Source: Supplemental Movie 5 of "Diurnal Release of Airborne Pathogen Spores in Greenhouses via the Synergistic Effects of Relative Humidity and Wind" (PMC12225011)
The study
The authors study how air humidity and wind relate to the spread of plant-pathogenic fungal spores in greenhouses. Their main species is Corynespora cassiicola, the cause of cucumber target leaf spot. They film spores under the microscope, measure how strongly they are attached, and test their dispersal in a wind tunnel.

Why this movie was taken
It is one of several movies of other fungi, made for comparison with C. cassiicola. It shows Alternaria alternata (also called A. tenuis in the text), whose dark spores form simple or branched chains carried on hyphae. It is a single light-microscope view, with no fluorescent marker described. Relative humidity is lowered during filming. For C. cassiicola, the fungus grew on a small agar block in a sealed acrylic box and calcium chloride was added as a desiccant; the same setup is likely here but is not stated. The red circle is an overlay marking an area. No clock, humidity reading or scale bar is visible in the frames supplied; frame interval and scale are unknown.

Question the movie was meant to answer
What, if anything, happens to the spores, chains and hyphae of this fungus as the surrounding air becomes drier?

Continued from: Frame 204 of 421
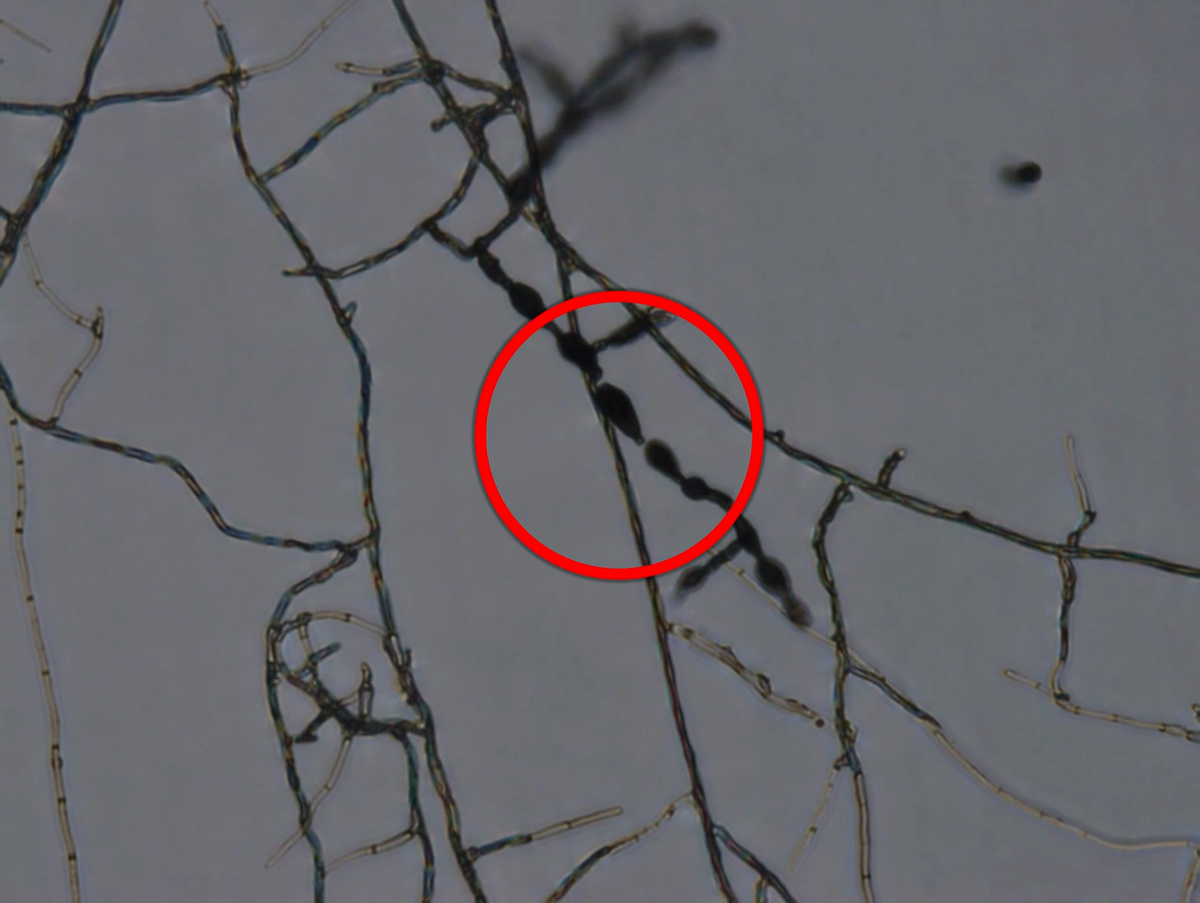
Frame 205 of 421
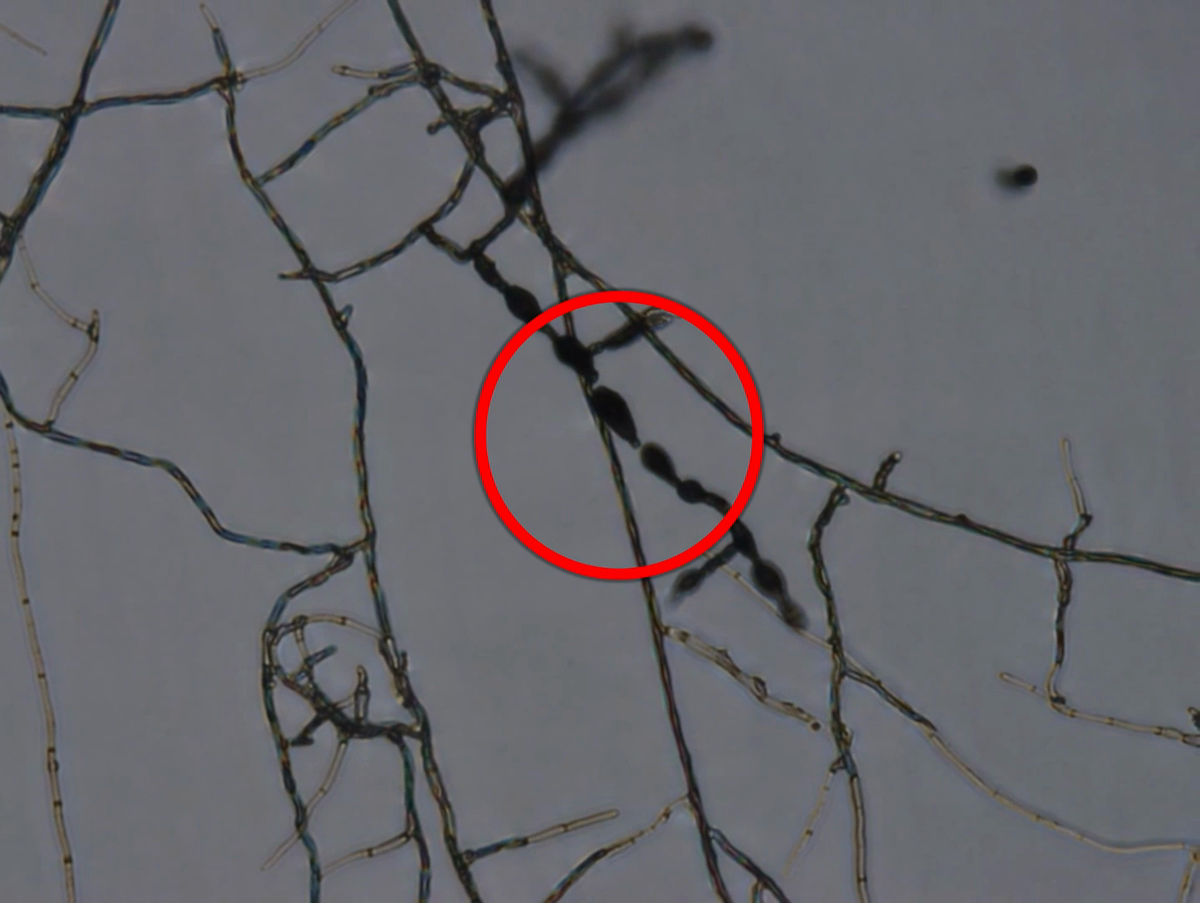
The colony shows no new drying response over this step. The mycelium, every part of the broken chain, the aerial chain and the isolated body shift back together toward their earlier positions, so the last step was probably another brief knock to the sample or stage that is now settling. Both gaps keep their width through it, and the large conidium between them does not turn or slide along the hypha beneath it. Its pale stub still ends short of its neighbour, so the split has neither closed nor spread to another neck.

The hyphae have not all collapsed alike. The darker ones look pinched and ribbon-like, but several thin, pale hyphae remain smooth tubes with clear septa. That does not support my earlier expectation that pale hyphae would shrivel first. They probably lie against or within the moist medium, which would keep them supplied with water and could also make them look pale, because a wall bends light less in wet medium than in air. Exposure to air may therefore matter more than wall pigment, though the frames cannot confirm their depth.

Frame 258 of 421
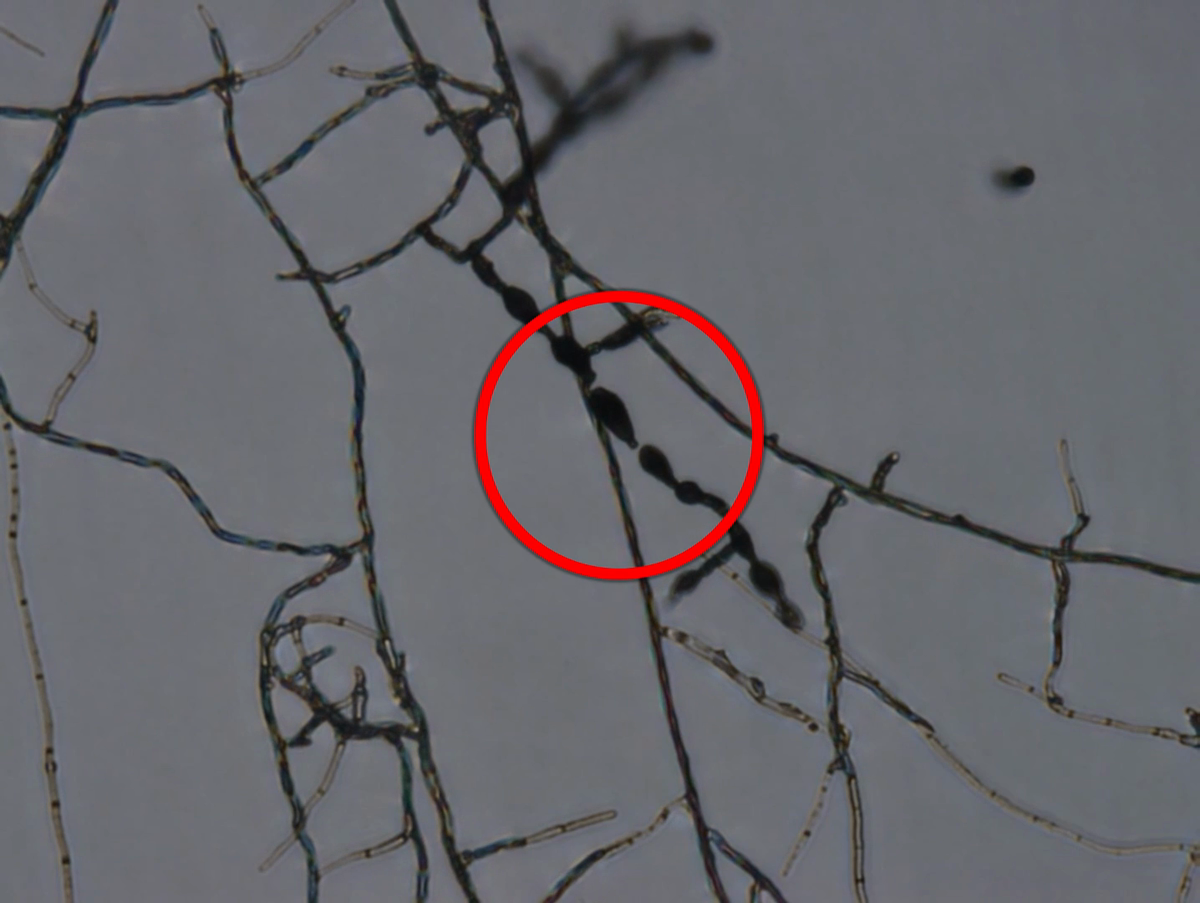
The colony moves from sudden events to slow creep: no further neck breaks over this longer interval, but the broken ends keep drawing apart. The gap on the inner side of the cut-off conidium widens slightly as the spore nearer the base retreats farther, and the outer gap grows to about a third of a conidium's width. The large conidium between them neither turns nor slides much on the hypha beneath it. Parts on either side of it are therefore probably still shrinking or relaxing, while contact with the hypha holds it.

The exposed hyphae stay pinched and do not refill. The aerial chain's tip shifts only slightly beyond the shared drift, so its base may still be creeping. The pale tip of the upper side branch shows a folded outline with a notch, probably because a young, thin-walled spore is caving in, although the raised parts also come into sharper focus late in the interval.

The cut-off spores still do not leave, so drying here has probably loosened them without launching them; in other dry-spored fungi, wind often completes removal.

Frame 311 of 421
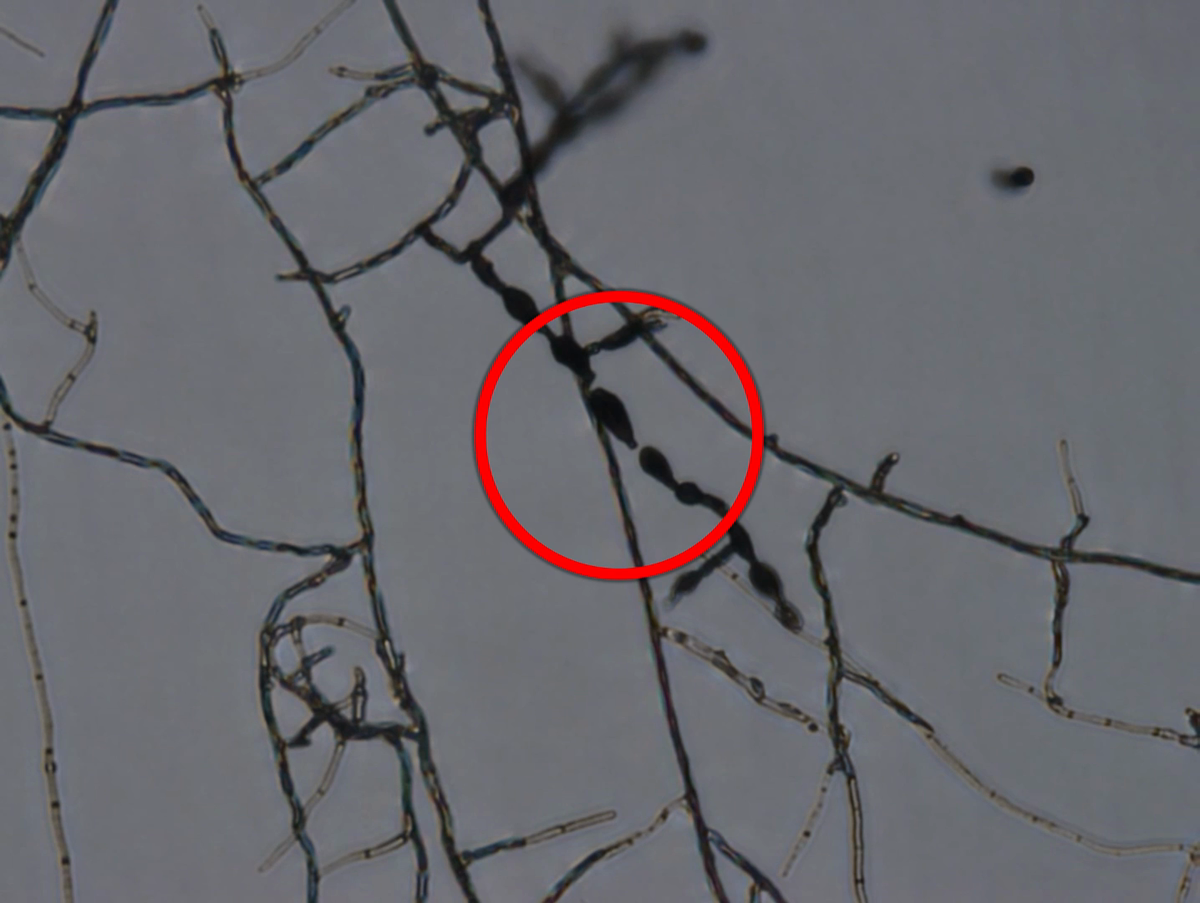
The colony continues its slow creep: the exposed hyphae are already collapsed and no third neck gives way, but both gaps in the chain still widen slightly, the outer one most, as its outer neighbour draws farther away. The cut-off conidium, its stub still visible, does not turn or slide appreciably on the hypha beneath it. The pinched hyphae do not refill, while the thin, pale ones still look like smooth tubes. The pale tip of the upper side branch looks more deeply folded, which fits continued water loss from a thin-walled young spore.

The free-standing aerial chain, which had been creeping the other way, reverses and ends very slightly farther back toward the mycelium, while the anchored hyphae stay in register. That is more than stage drift would give, so its base may still be relaxing or drying.

Two abrupt breaks followed by this long creep suggest that most strain is released when a neck parts, and that the remaining water leaves slowly. The loosened spores still do not leave, so parting a neck and removing a spore look like separate steps, the second probably needing a force such as wind to overcome surface adhesion.

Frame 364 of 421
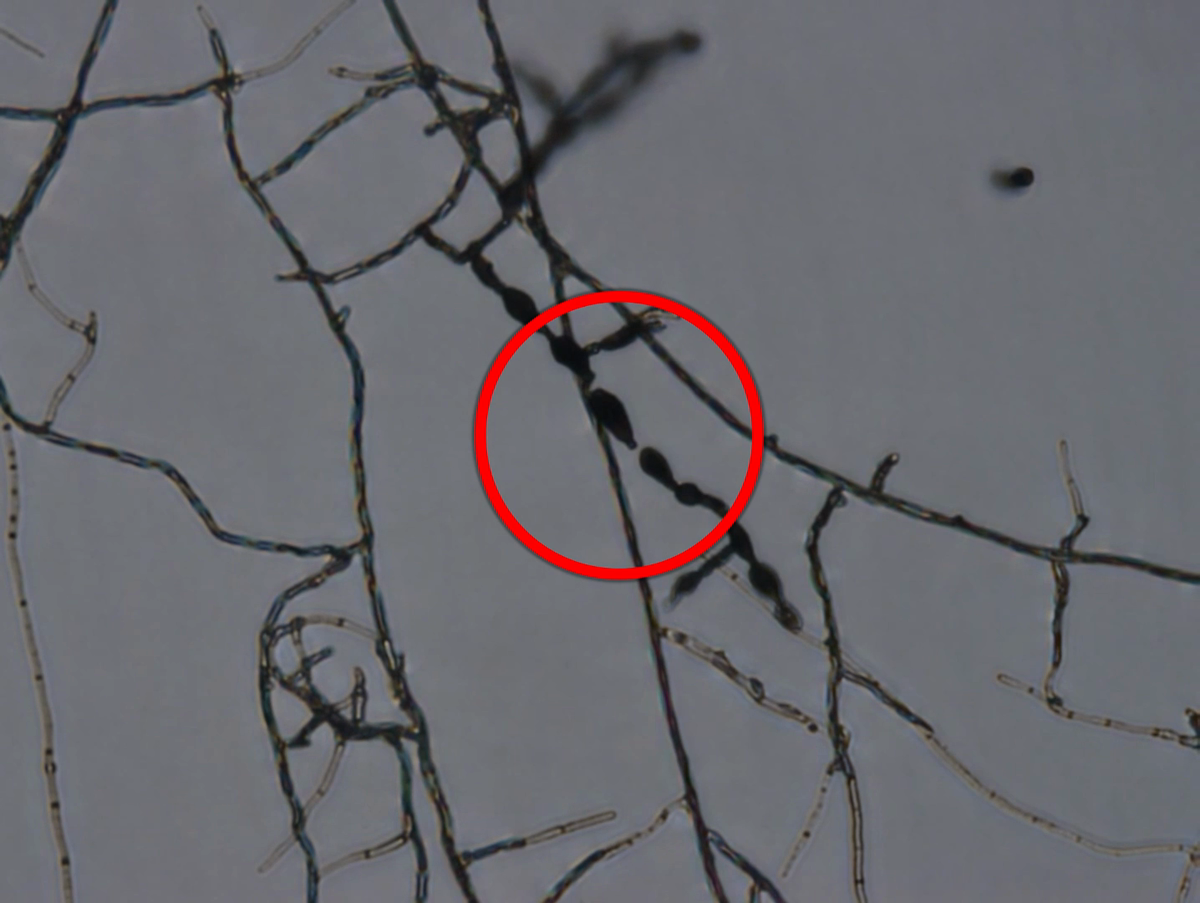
The colony is slowing toward rest, with no new neck break and no spore leaving. Both gaps in the circled chain widen by only a trace, less than over the previous interval. The conidium cut off between them still rests against the hypha with its stub pointing at its neighbour, and the outer segment stays in place with its side branch attached. The exposed hyphae remain pinched and do not refill.

The free-standing aerial chain again ends very slightly farther back toward the mycelium, in the same direction as late in the last interval, while the anchored hyphae and isolated body stay in register. A sustained one-way shift fits slow creep better than air currents, which would more likely sway it back and forth. Its base is therefore probably still losing a little water or relaxing, although most of the exposed cells seem close to equilibrium with the air. This remaining movement is small, and the aerial chain stays attached.

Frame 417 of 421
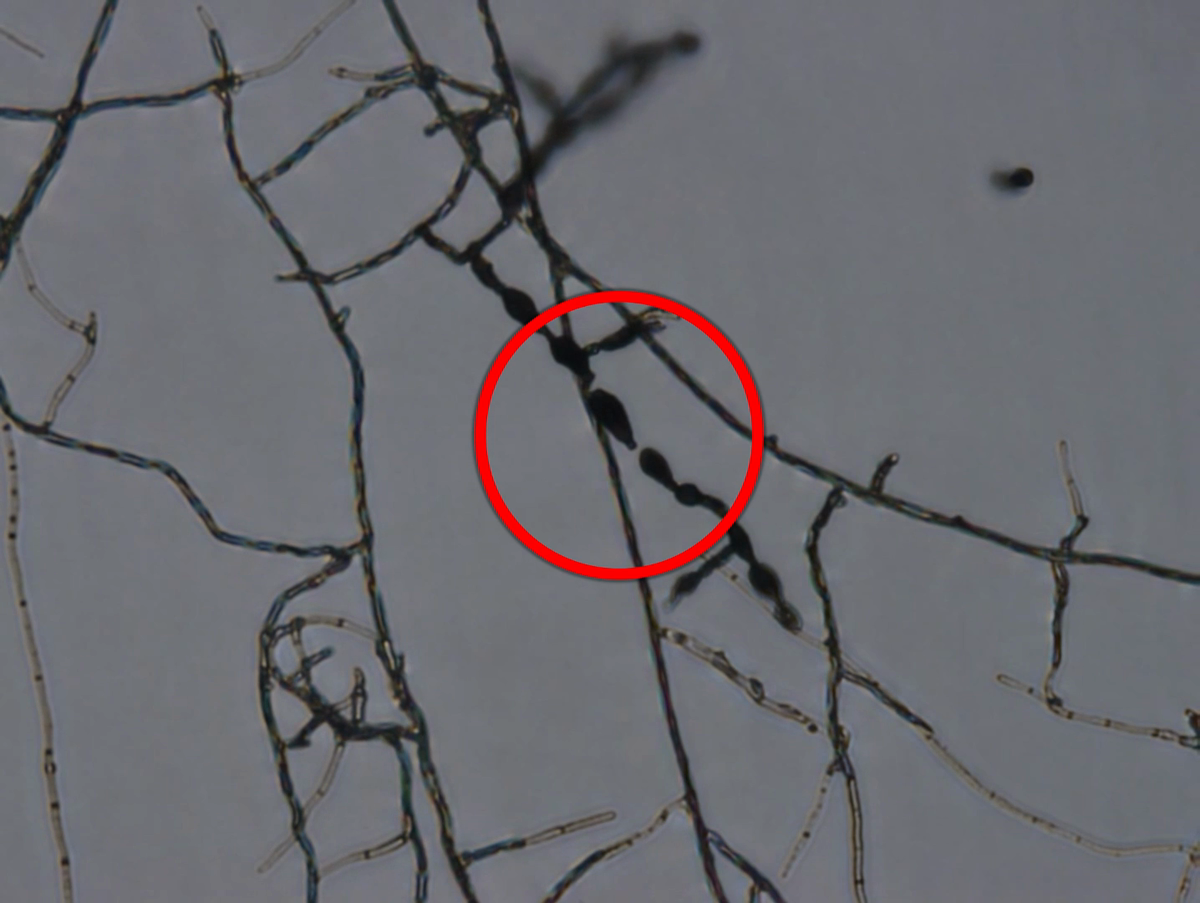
The colony has come to rest, probably because its exposed cells have lost most of the water they will lose in this air. The aerial chain now keeps its tip almost in register with the anchored hyphae, and the two gaps in the circled chain no longer widen. The stalks have therefore probably settled, although very slow creep could go unseen.

The pinched hyphae do not refill, and the cut-off conidium stays on its hypha. With only a few frames left, the visible response amounts to a slow turning of the free-standing chains that became a rapid swing, collapse of the exposed hyphae, slight slimming of conidia, and two probable neck breaks whose gaps crept wider before everything settled. Drying seems to fragment this chain without throwing spores off. The fragments are probably held by surface adhesion, which wind might overcome, but this movie does not test that.

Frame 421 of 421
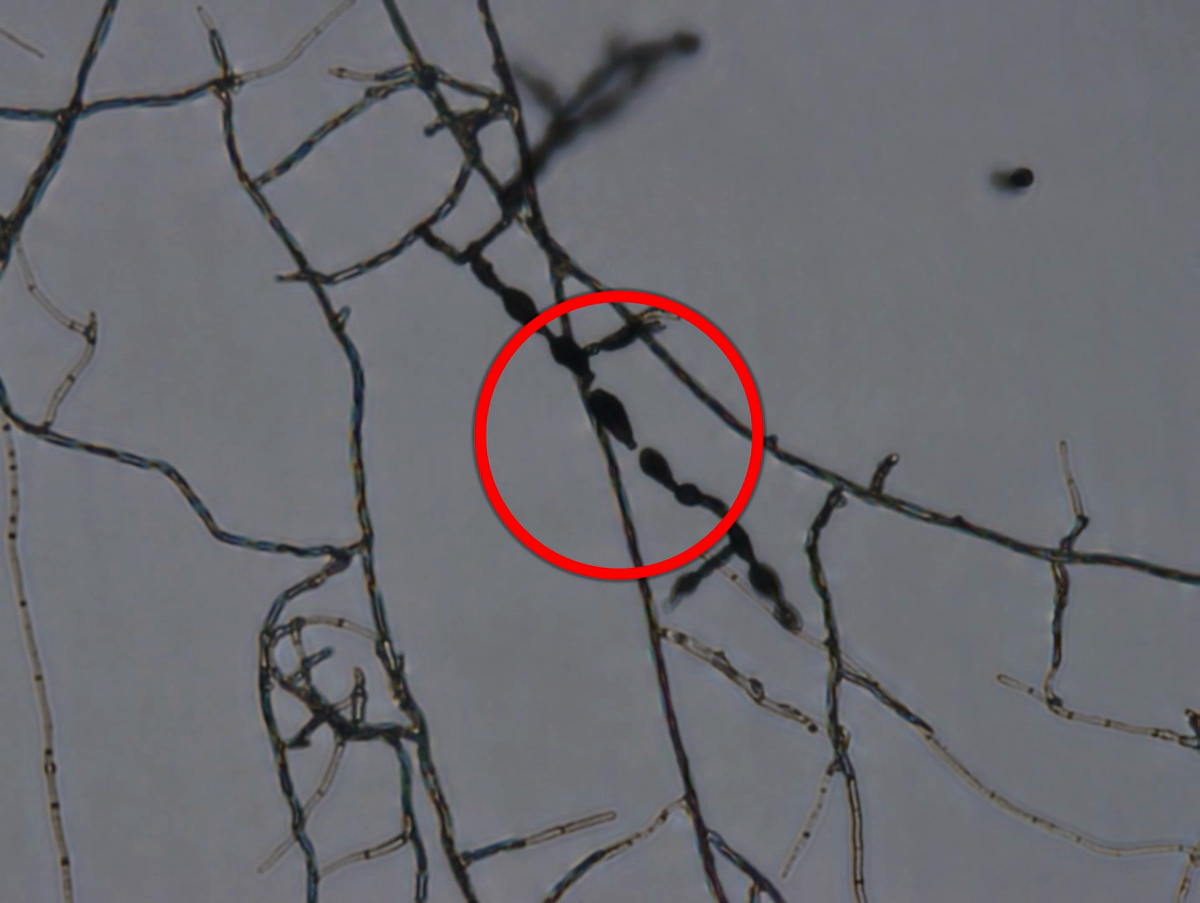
The colony ends the movie at rest: over these last few frames no hypha refills or flattens further, no other neck parts, and no spore leaves. Both gaps in the circled chain persist, the cut-off conidium stays on its hypha, and the aerial chain's tip stays in register with the anchored mycelium. So short an interval adds little to the earlier evidence that the exposed cells have settled.

The final state does show where the tissue is weak. The dark conidia have slimmed by less than a tenth beside hyphae that have lost up to about a third of their width, and the pale tip of the upper side branch is folded. Failure therefore fell on junctions between mature spores rather than on their bodies, probably because their melanised walls are stiff and the septal necks narrow. Even so, only two necks in this chain appear to have broken, and the aerial chain stays attached, so junctions probably differ in maturity or in the strain they received. With one colony and no humidity reading, drying remains the likely cause rather than a proven one.

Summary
*Alternaria alternata* builds branched chains of conidia, each joined to the next by a narrow neck, on a septate mycelium. Detaching a spore means parting a neck and then overcoming any surface contact. No clock is visible, so times are frames.

Through about frame 110, hyphae stayed smooth and the circled chain stayed joined, but the response had probably begun: from about frame 30 the isolated upright body's tail turned steadily, by some 10°, the aerial chain crept, and hyphal tints drifted. By 133 some hyphae looked uneven. Between 133 and 166, many became pinched and ribbon-like, losing up to a quarter of their width, probably from water loss. The free-standing chains swung or turned quickly, and from about 145 to 148 a gap opened between two large conidia as the inner one drew back. A second neck parted abruptly between 171 and 172, freeing the intervening conidium on both sides. Afterwards no neck broke, but both gaps crept wider until about 364, when the colony came nearly to rest.

The larger dark conidia slimmed by up to a tenth, and the pale tip of the upper side branch folded. No spore visibly left. Brief shared jumps at 111, 167 and 204 were knocks that largely reversed in the next frame, not responses of the fungus.

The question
The movie answers partly. As the air was presumably drying, exposed hyphae collapsed and probably twisted, free-standing chains moved, conidia shrank slightly, and the circled chain appeared to break at two necks. Compare frames 1 and 110 for the slow turn, 133 with 166 for collapse and the first break, and 171 with 172 for the second. Frame 421 shows that the gaps persisted, wider than at 205, and the spores remained.

The authors' caption calls this spore release. In their companion movie of *C. cassiicola*, described as showing release, the circled spore likewise parts at a gap that widens as the cells below it shrink, and it stays in view. So "release" here is best read as loss of attachment; departure into air was not seen. A fine thread could remain. Without a humidity reading, timing or a constant-humidity control, drying is the likely cause rather than a proven one. One colony cannot show how common this is.

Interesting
1. Uneven collapse. Dark hyphae became ribbon-like, while several pale ones stayed smooth, sometimes along one continuous strand. Pale stretches may lie in moist medium, which would also weaken their contrast, or differ in age or wall. The difference is clear, its cause uncertain. Optical sectioning with a wall stain, before and after drying, would separate depth from wall type.

2. An early, moving stalk. The isolated body's blurred tail turned by about 75° in all: slowly at first, then mostly between 133 and 166, when the tail also shortened. If this is an upright chain, its stalk is twisting or tilting well before any hypha visibly collapses, and such a stalk could supply the strain on necks. The movement is fairly certain, the mechanism tentative. Side-view filming through repeated drying and rewetting would tell twist from tilt and show whether it reverses.

3. Selective breaks. Only two necks visibly parted, both flanking the same large conidium, one opening over several frames and the other within a single frame. Their septa may have been more mature, or contact with the underlying hypha may have anchored that spore while its neighbours shrank away. Confidence is low with one chain. Electron microscopy of septa, and drying of supported and free chains of known age, would test this.

